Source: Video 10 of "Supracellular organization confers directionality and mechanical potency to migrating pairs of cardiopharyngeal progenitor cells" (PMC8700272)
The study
The authors combine 3D computer simulations with confocal imaging of Ciona robusta embryos to study how trunk ventral cells (TVCs), which normally migrate as a leader-trailer pair between epidermis and endoderm, organise their movement.

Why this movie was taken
It films a TVC without a normal migrating partner, for comparison with control pairs. Foxf>Sar1dn, a dominant-negative inhibitor of the secretory pathway, is misexpressed in TVCs to produce this. Magenta: epidermal cell membranes (hCD4::mCherry), used to orient the embryo. The caption lists nuclei as H2B::mCherry and TVC-lineage membranes as hCD4::GFP, but the green signal looks like rounded nuclei, as with the H2B::GFP used elsewhere in the paper; this is unsure. Mesp markers also label the TVCs' sister cells, the anterior tail muscles. The coloured line is the tracked nucleus centroid's path, early blue to late red; the green ball is probably tracking software's marker. Single panel. Methods give one stack every 3.5 min for 4-5 h; no clock is printed. Scale bar 10 µm.

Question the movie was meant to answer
How does a TVC move when it migrates without its partner, and what path does its nucleus take?

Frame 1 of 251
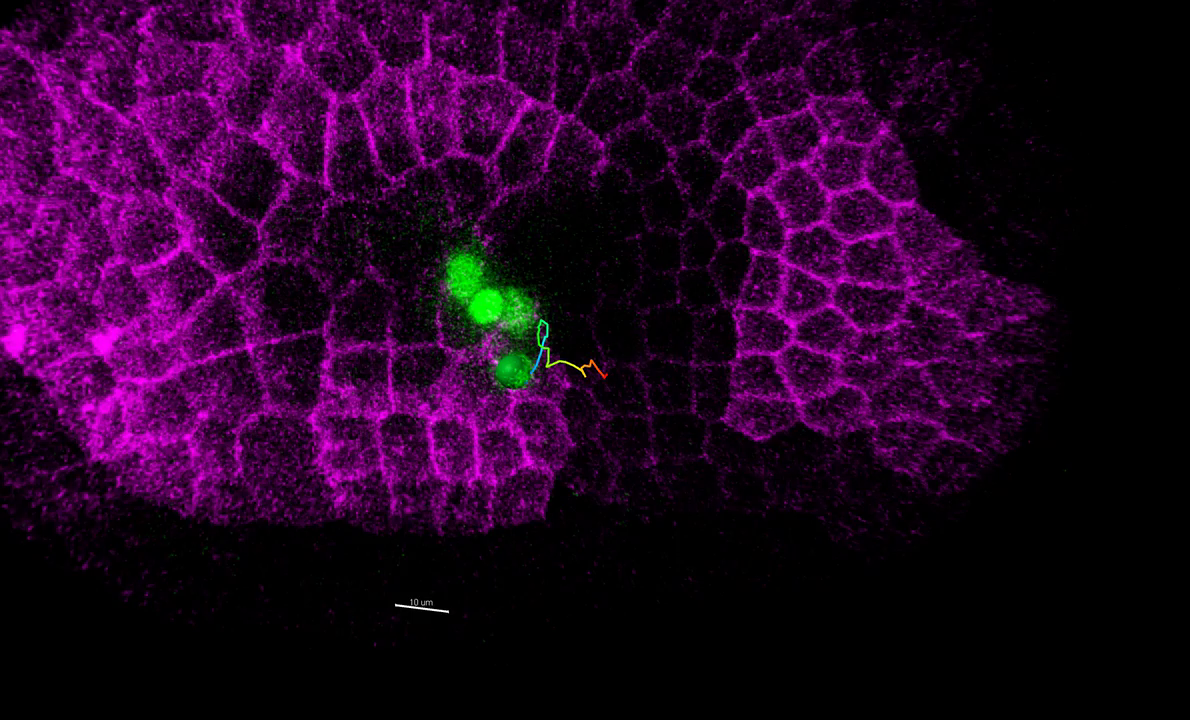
The trunk ventral cells (TVCs) are cardiopharyngeal progenitors that normally migrate out of the tail into the trunk as a leader-trailer pair, squeezed between epidermis and endoderm. In control embryos the two cells stay in contact and polarise as a unit. Here Foxf drives Sar1dn in TVCs, blocking COPII-dependent export from the ER and so probably starving the cell surface of newly made adhesion proteins, receptors and secreted matrix. The experiment asks whether a TVC without a normal partner can still move persistently.

At the start, the epidermis forms a continuous sheet of polygonal cells, outlined by hCD4::mCherry, over a small cluster of Mesp-lineage cells. These appear as three rounded signals, most like nuclei, plus the tracked cell under its marker, slightly apart from the rest. The brightest of the three is also the most compact; the other two look larger, which would fit anterior tail muscle sisters, but the frame cannot assign them, nor show which cells carry Sar1dn.

The tracked cell has yet to travel. Its path, already drawn in full, starts beneath the marker, runs toward the level of its neighbours, doubles back in a narrow loop, then leaves the cluster along a kinked course, presumably trunkward. Its ends lie only about 17 µm apart in this projection, so the drawn path predicts a clear detour before the advance.

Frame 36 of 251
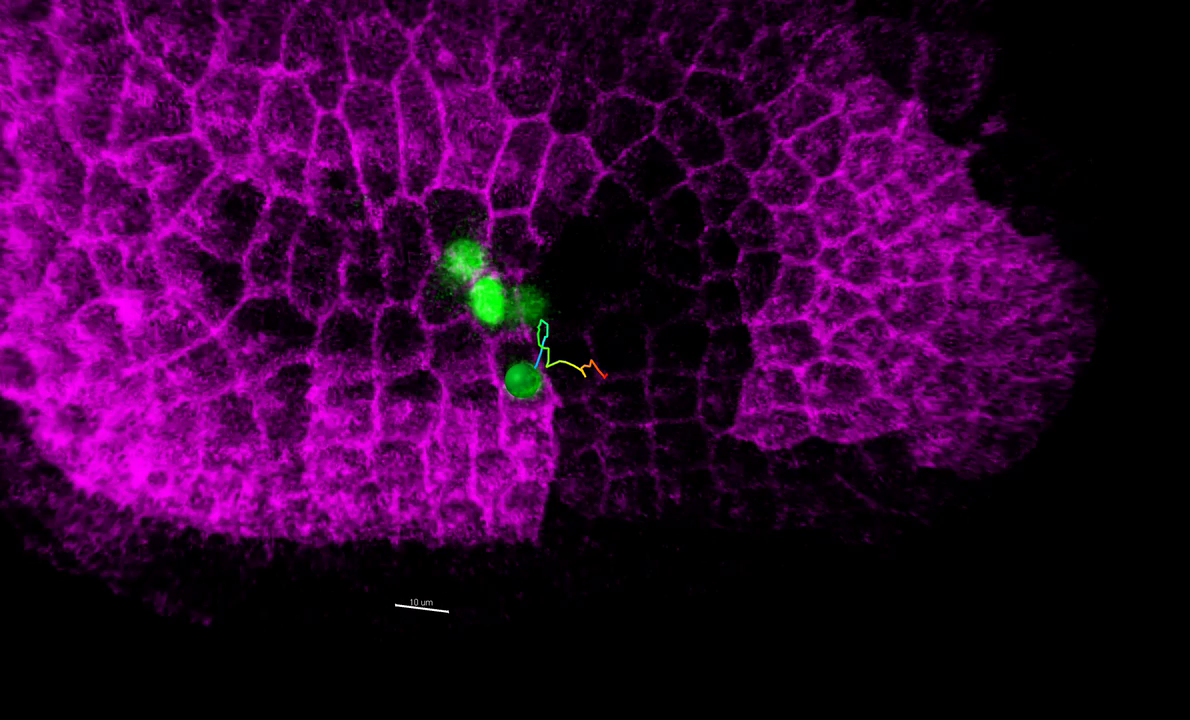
The tracked TVC has not yet begun directed migration. Its nucleus shifts only 2-3 µm in this projection, mostly early, and then stays put. The gap to its nearest Mesp-lineage neighbour widens slightly, from about 11 to 14 µm, so the cell is neither catching up with the cluster nor clearly advancing.

The surrounding epidermis deforms by a similar amount: cell outlines on both the tail and trunk sides shift 2-4 µm in roughly the same direction as the nucleus. Tissue growth or embryo drift could therefore carry the nucleus this far without active crawling. The three other lineage cells stay grouped, though the farthest edges away and the one nearest the tracked cell dims, perhaps by lying deeper.

So far the nucleus has covered only the short, irregular start of its drawn path; the long limb toward the neighbours' level is still untravelled. Stalling fits weak polarisation without a partner, but could equally be a pre-migratory phase.

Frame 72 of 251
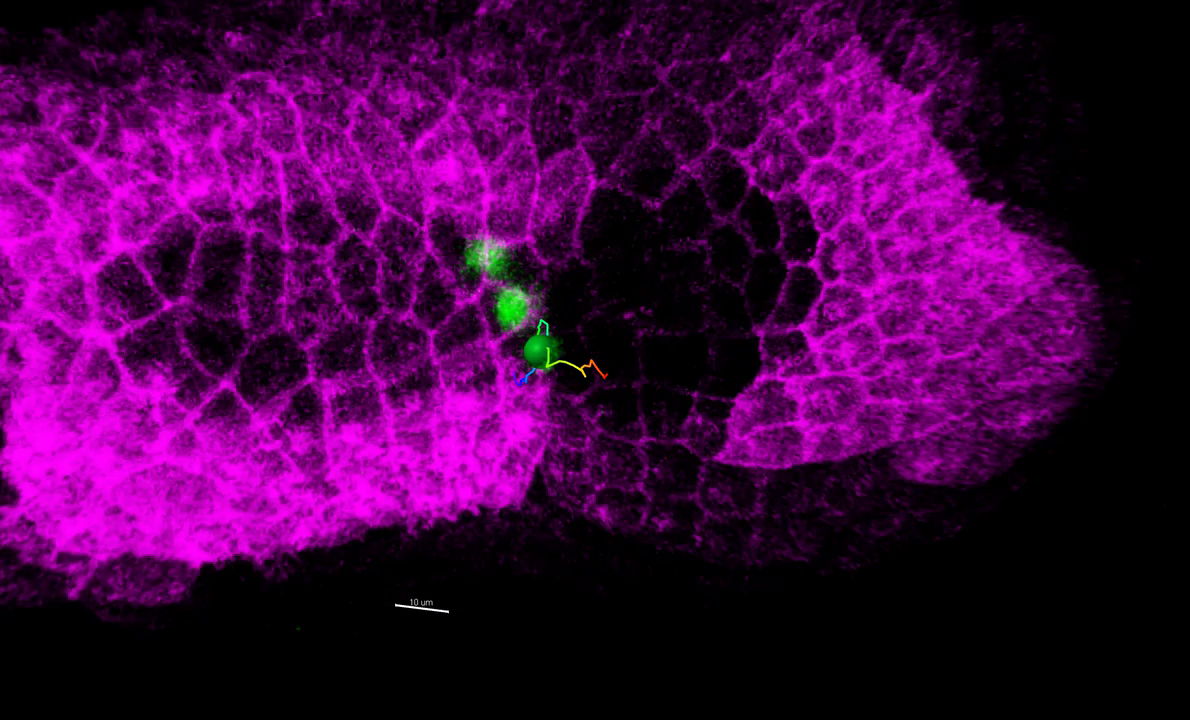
The tracked TVC starts moving, but sideways toward its lineage neighbours rather than straight toward the presumptive trunk. Its nucleus stays nearly still until about frame 50, then shifts in successive steps, about 6 µm in total, with the largest, nearly 3 µm, at frame 72. The image renews only once every six frames, so each step is the travel between two stacks, not a jump by the cell. The nucleus now lies partway along the first limb of its path, with the start exposed behind it, so the predicted detour is under way.

The gap to the bright, compact Mesp-lineage neighbour shrinks from about 16 to 10 µm. The two bright neighbours shift only about 5 µm, mostly along the body axis, and the epidermis also deforms as the embryo turns or elongates. Drift alone would not obviously close the gap, so some active crawling is likely, though a tilt in depth could mimic it.

The third neighbour fades but does not vanish: it remains as a dim signal against the trunkward side of the bright one, probably deeper or losing signal. Without a partner, the TVC may be poorly oriented; attraction to its neighbours is another possibility.

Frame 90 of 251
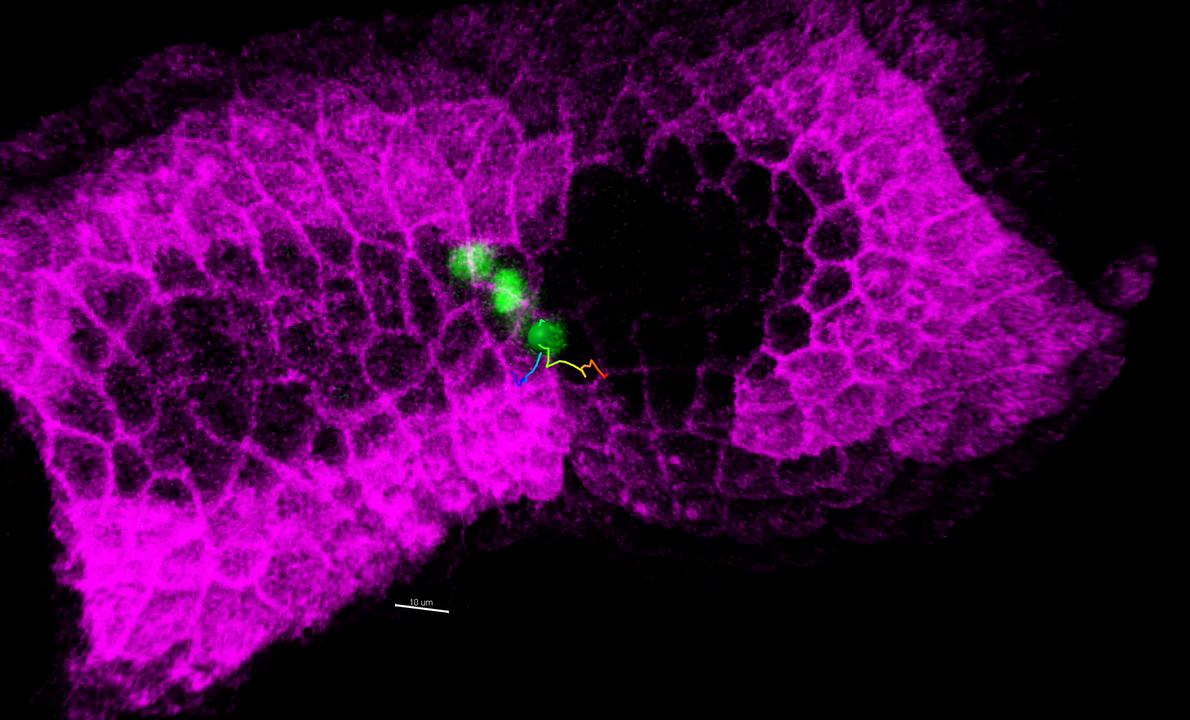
The tracked TVC makes one more short step, then stalls partway along the first limb of its detour. Its nucleus moves about 2 µm by frame 78, continuing toward the level of its Mesp-lineage neighbours, and then barely shifts. It is still 3-4 µm short of the tip of the loop in its track and has not begun the advance toward the presumptive trunk.

The TVC no longer closes on the bright, compact neighbour. That cell shifts about 3-4 µm in a similar direction, and the gap stays near 10-11 µm. This shared movement weakens the case for active crawling or attraction: tissue deformation could carry both cells. Meanwhile, the tail epidermis swings markedly relative to the trunk, probably as the tail bends or rolls, and the TVC lies near that hinge.

The dim third nucleus changes place more than the TVC does: from the trunkward side of the bright neighbour it comes round into the space between that cell and the TVC, so it is now the TVC's nearest lineage neighbour in projection. If it lies deeper, rolling alone could shift it this way. A step followed by a pause fits poor persistence without a partner, though nuclear positions cannot tell whether the TVC is really out of contact.

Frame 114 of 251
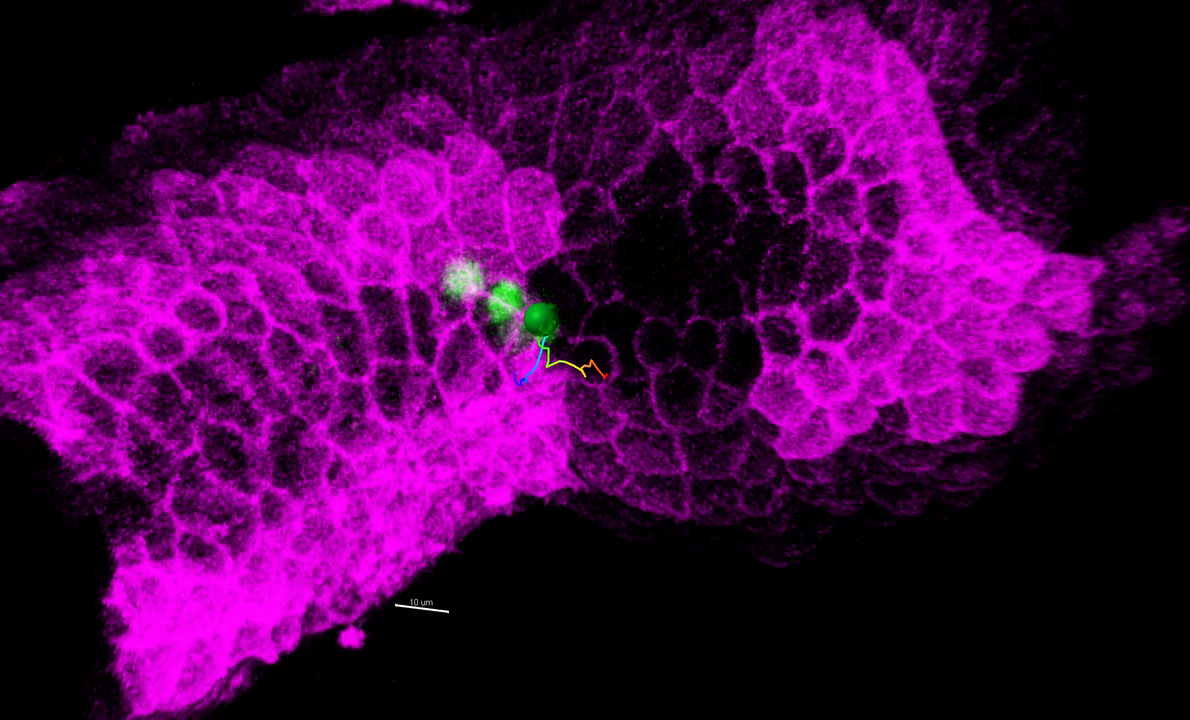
The tracked TVC still hasn't advanced toward the presumptive trunk; instead it edges further toward its Mesp-lineage neighbours and reaches the tip of its loop. Its nucleus stays put until about frame 107, then shifts 3-4 µm over the next two stacks, by frame 114.

The gap to the bright, compact neighbour narrows from about 11 to 7 µm, partly because the two bright neighbours shift 2-4 µm the opposite way, roughly toward the TVC's level. The dim third nucleus comes closer still: it now lies beside the TVC on its tailward side, about 5 µm centre to centre in projection, less than a nuclear diameter. The TVC therefore need not be isolated at this stage, unless the two are separated in depth.

Simple shared drift cannot explain this convergence. Active crawling or attraction could, but so could embryo rolling, which would foreshorten the row and slide cells at different depths past each other. Rolling or a change in depth is plausible: epidermal outlines now cross much of the formerly unmarked trunk region, and the tail surface also reorganises.

Long pauses and a short off-axis step still suggest weak persistence, but nuclear positions cannot show whether these cells touch.

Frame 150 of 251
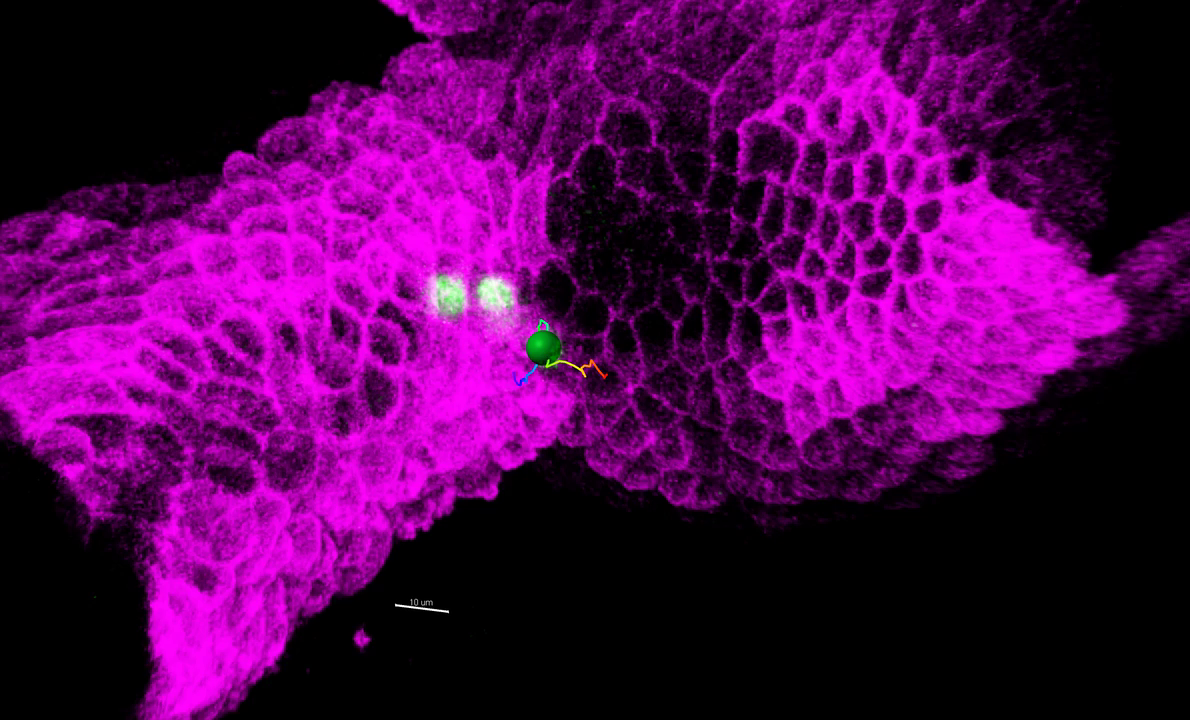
The tracked TVC reverses: it abandons the neighbours' level and returns along the second limb of its loop, still without advancing into the presumptive trunk. Its nucleus lingers near the tip until about frame 132, then backs away, covering about 5 µm by frame 150, with the largest step at frame 144.

The bright, compact neighbour moves only about 2 µm, slightly the other way, so its gap to the TVC widens from about 7 to 13 µm. The dim nucleus also parts from the TVC, from about 5 to 9 µm, moving back against the bright one. That weakens the suggestion of attraction, or at least shows that any attraction did not last. The two bright neighbours keep a spacing of about 9 µm, but their row pivots as the tail epidermis is reshaped. Simple drift of the whole tissue fails to explain the retreat, although embryo rolling could carry cells at different depths in opposite directions.

If the retreat is active, the cell has probably repolarised, as expected when no partner stabilises its front and rear.

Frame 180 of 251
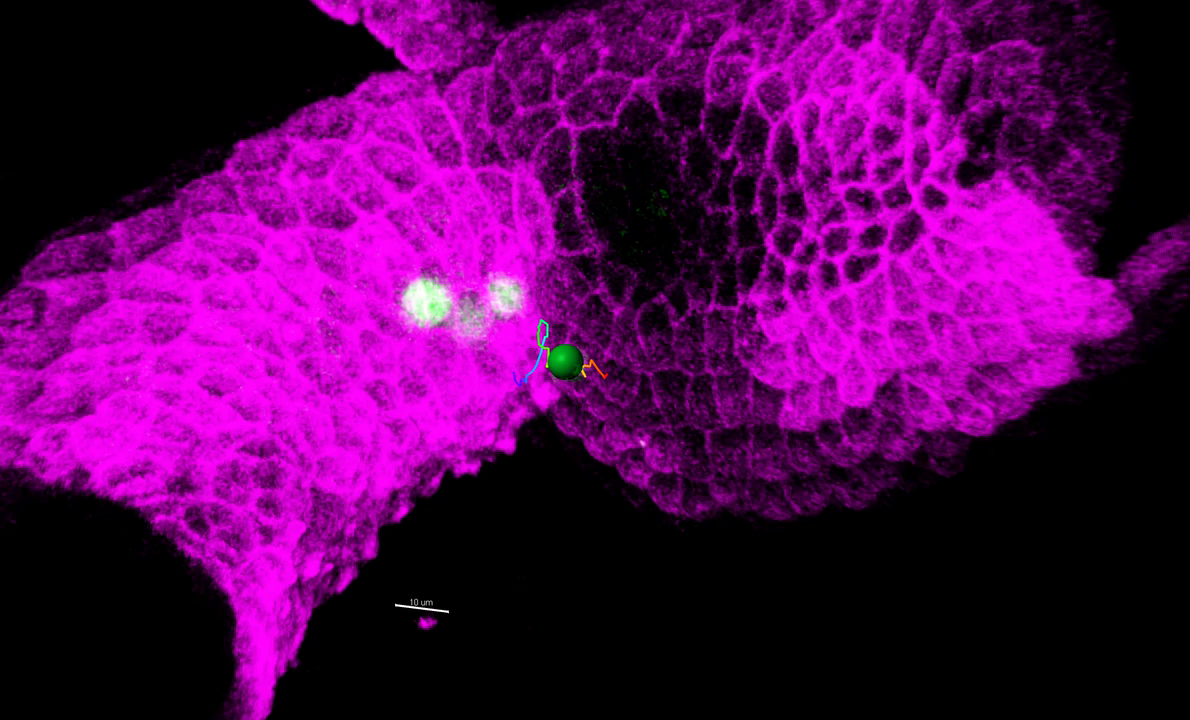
The tracked TVC finally begins to advance toward the presumptive trunk. Its nucleus barely moves until about frame 160, completes its retreat with a step of 2-3 µm at frame 162, pauses, then turns trunkward at frame 174, gaining 3-4 µm by frame 180.

The two bright Mesp-lineage cells separate from about 9 to 15 µm: the farther one moves roughly 4 µm tailward, the nearer about 2 µm trunkward. The dim third nucleus slides tailward by about 6 µm into the space between them and becomes distinct. It began on the trunkward side of the compact bright cell, so these two have exchanged order along the axis, through cell rearrangement or through rolling of cells at different depths. The tailward cells could be anterior tail muscles, but no marker separates them from TVCs.

The TVC is now more than 16 µm from every lineage neighbour. The far trunk margin hardly shifts, so whole-embryo drift does not explain the advance, although the tail epidermis is still reshaping and local tissue movement could contribute. The cell is probably repolarising and crawling alone: direction can emerge without close contact with these neighbours, but late and in steps.

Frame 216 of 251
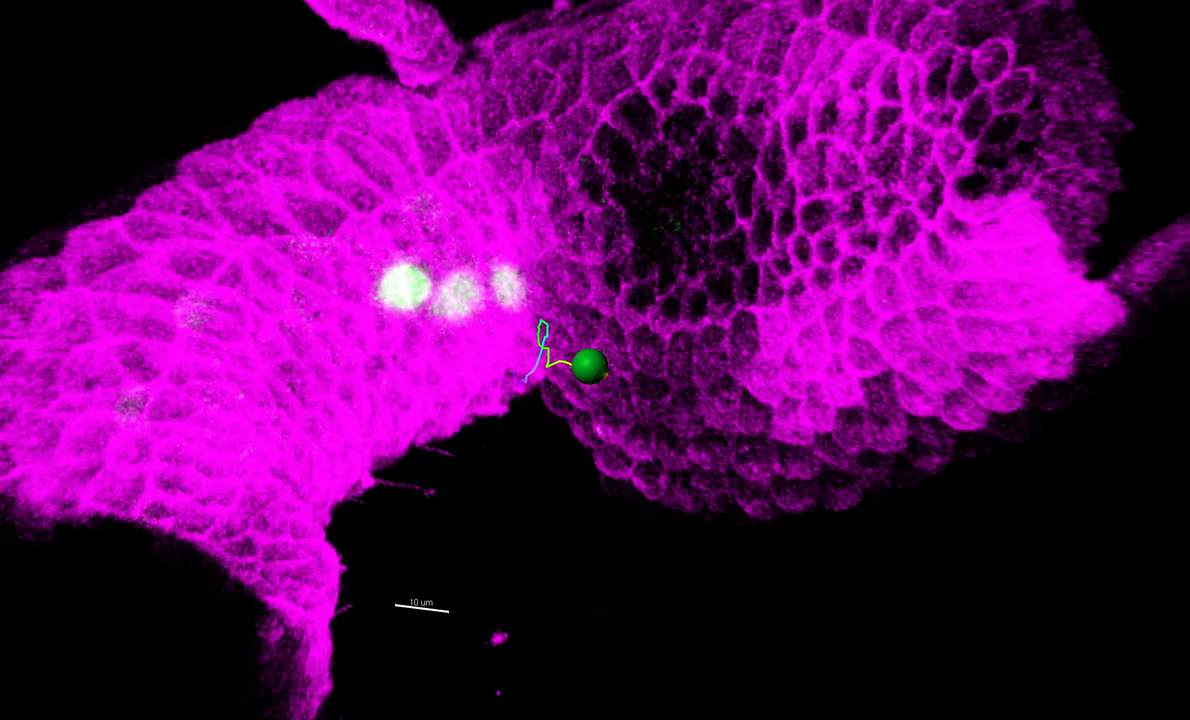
The tracked TVC keeps advancing into the presumptive trunk, but it wavers. Its nucleus gains 3-4 µm by frame 192, veering slightly sideways by frame 198. It then swings back about 2 µm by frame 204 and edges forward again, for a net gain of 4-5 µm. The main trunk margins and the epidermal outlines next to the cell hardly move along this axis, which strengthens the case for active crawling, although local tissue deformation could still contribute. Forward runs broken by sidesteps suggest a front that forms alone but is poorly stabilised, perhaps because no trailer suppresses competing protrusions; the nucleus cannot show protrusions directly.

The other Mesp-lineage cells do not follow. The far nucleus shifts about 5 µm, mostly tailward, and the middle one about 5 µm, mostly away from the ventral side, while the nearest stays almost in place, so its gap to the TVC widens from about 17 to 21 µm. The middle nucleus brightens, probably by coming nearer the surface. The far and middle nuclei are clearly larger than the nearest, which fits anterior tail muscle for those two but does not prove it.

Farther tailward, several fainter nuclei come up in a spaced row along the tail, probably other tail muscle cells with weak reporter expression. From frame 210 the first thin membrane threads also stand out from the concave margin of the tail.

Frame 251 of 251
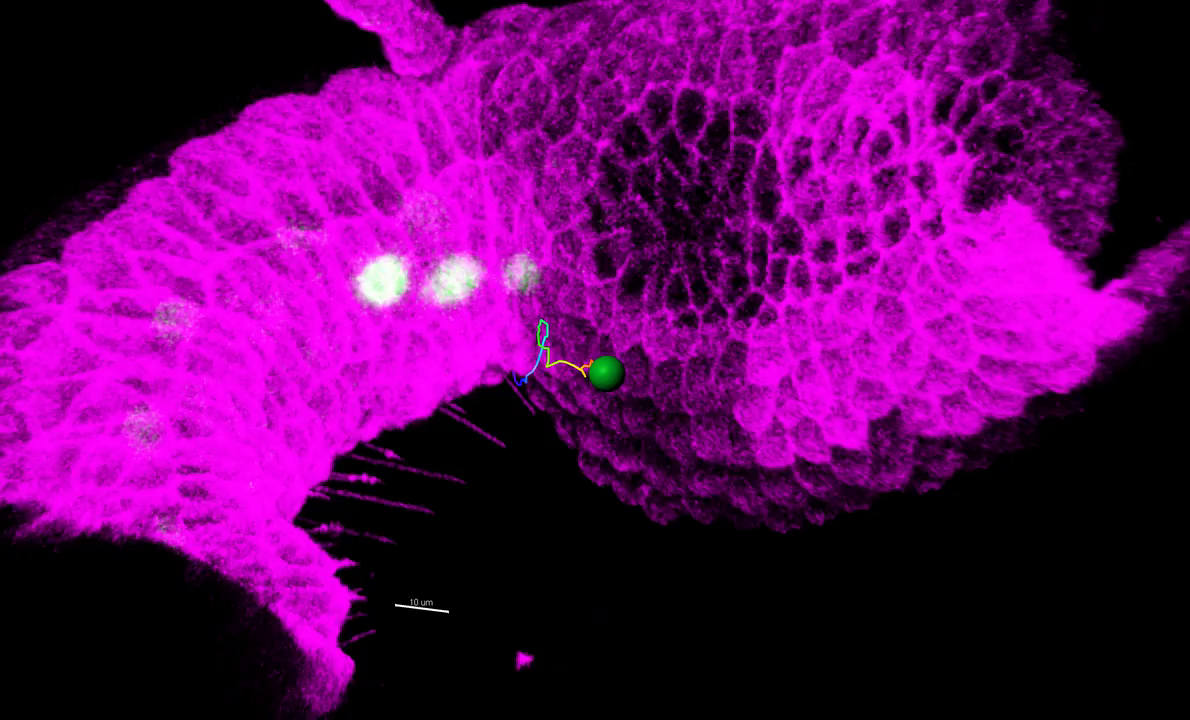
The tracked TVC ends the movie still ahead of its lineage neighbours, after a last short advance that loses momentum. Its nucleus wavers sideways until about frame 222, moves 4-5 µm obliquely by frame 234, of which 2-3 µm is trunkward, then nearly stops. Over the whole movie its net displacement is 17-18 µm, only about a third of the roughly 50 µm it travelled. This TVC can therefore advance ahead of its partner, but indirectly. In the study's control movie each cell of a pair makes about 15 µm net from 26-30 µm of track, so this path is less straight, mainly because of the early loop. That is one embryo of each kind, and any effect of Sar1dn on the cell itself is not separated here.

The farthest neighbour shifts about 4 µm tailward, while the nearest moves about 3 µm, partly trunkward, and dims. Normally each side carries two TVCs and two anterior tail muscles, and the muscle nuclei stay in the tail behind the pair. The two larger, brighter tailward nuclei would be the muscles, so the small nearest one is probably the left-behind TVC.

The tail epidermis draws back, and its parallel membrane threads lengthen from about 12 to 23 µm. Their outer ends hold nearly still while their bases recede with the tail, so they are probably retraction fibres or tethers pulled out by the withdrawing surface rather than growing protrusions.

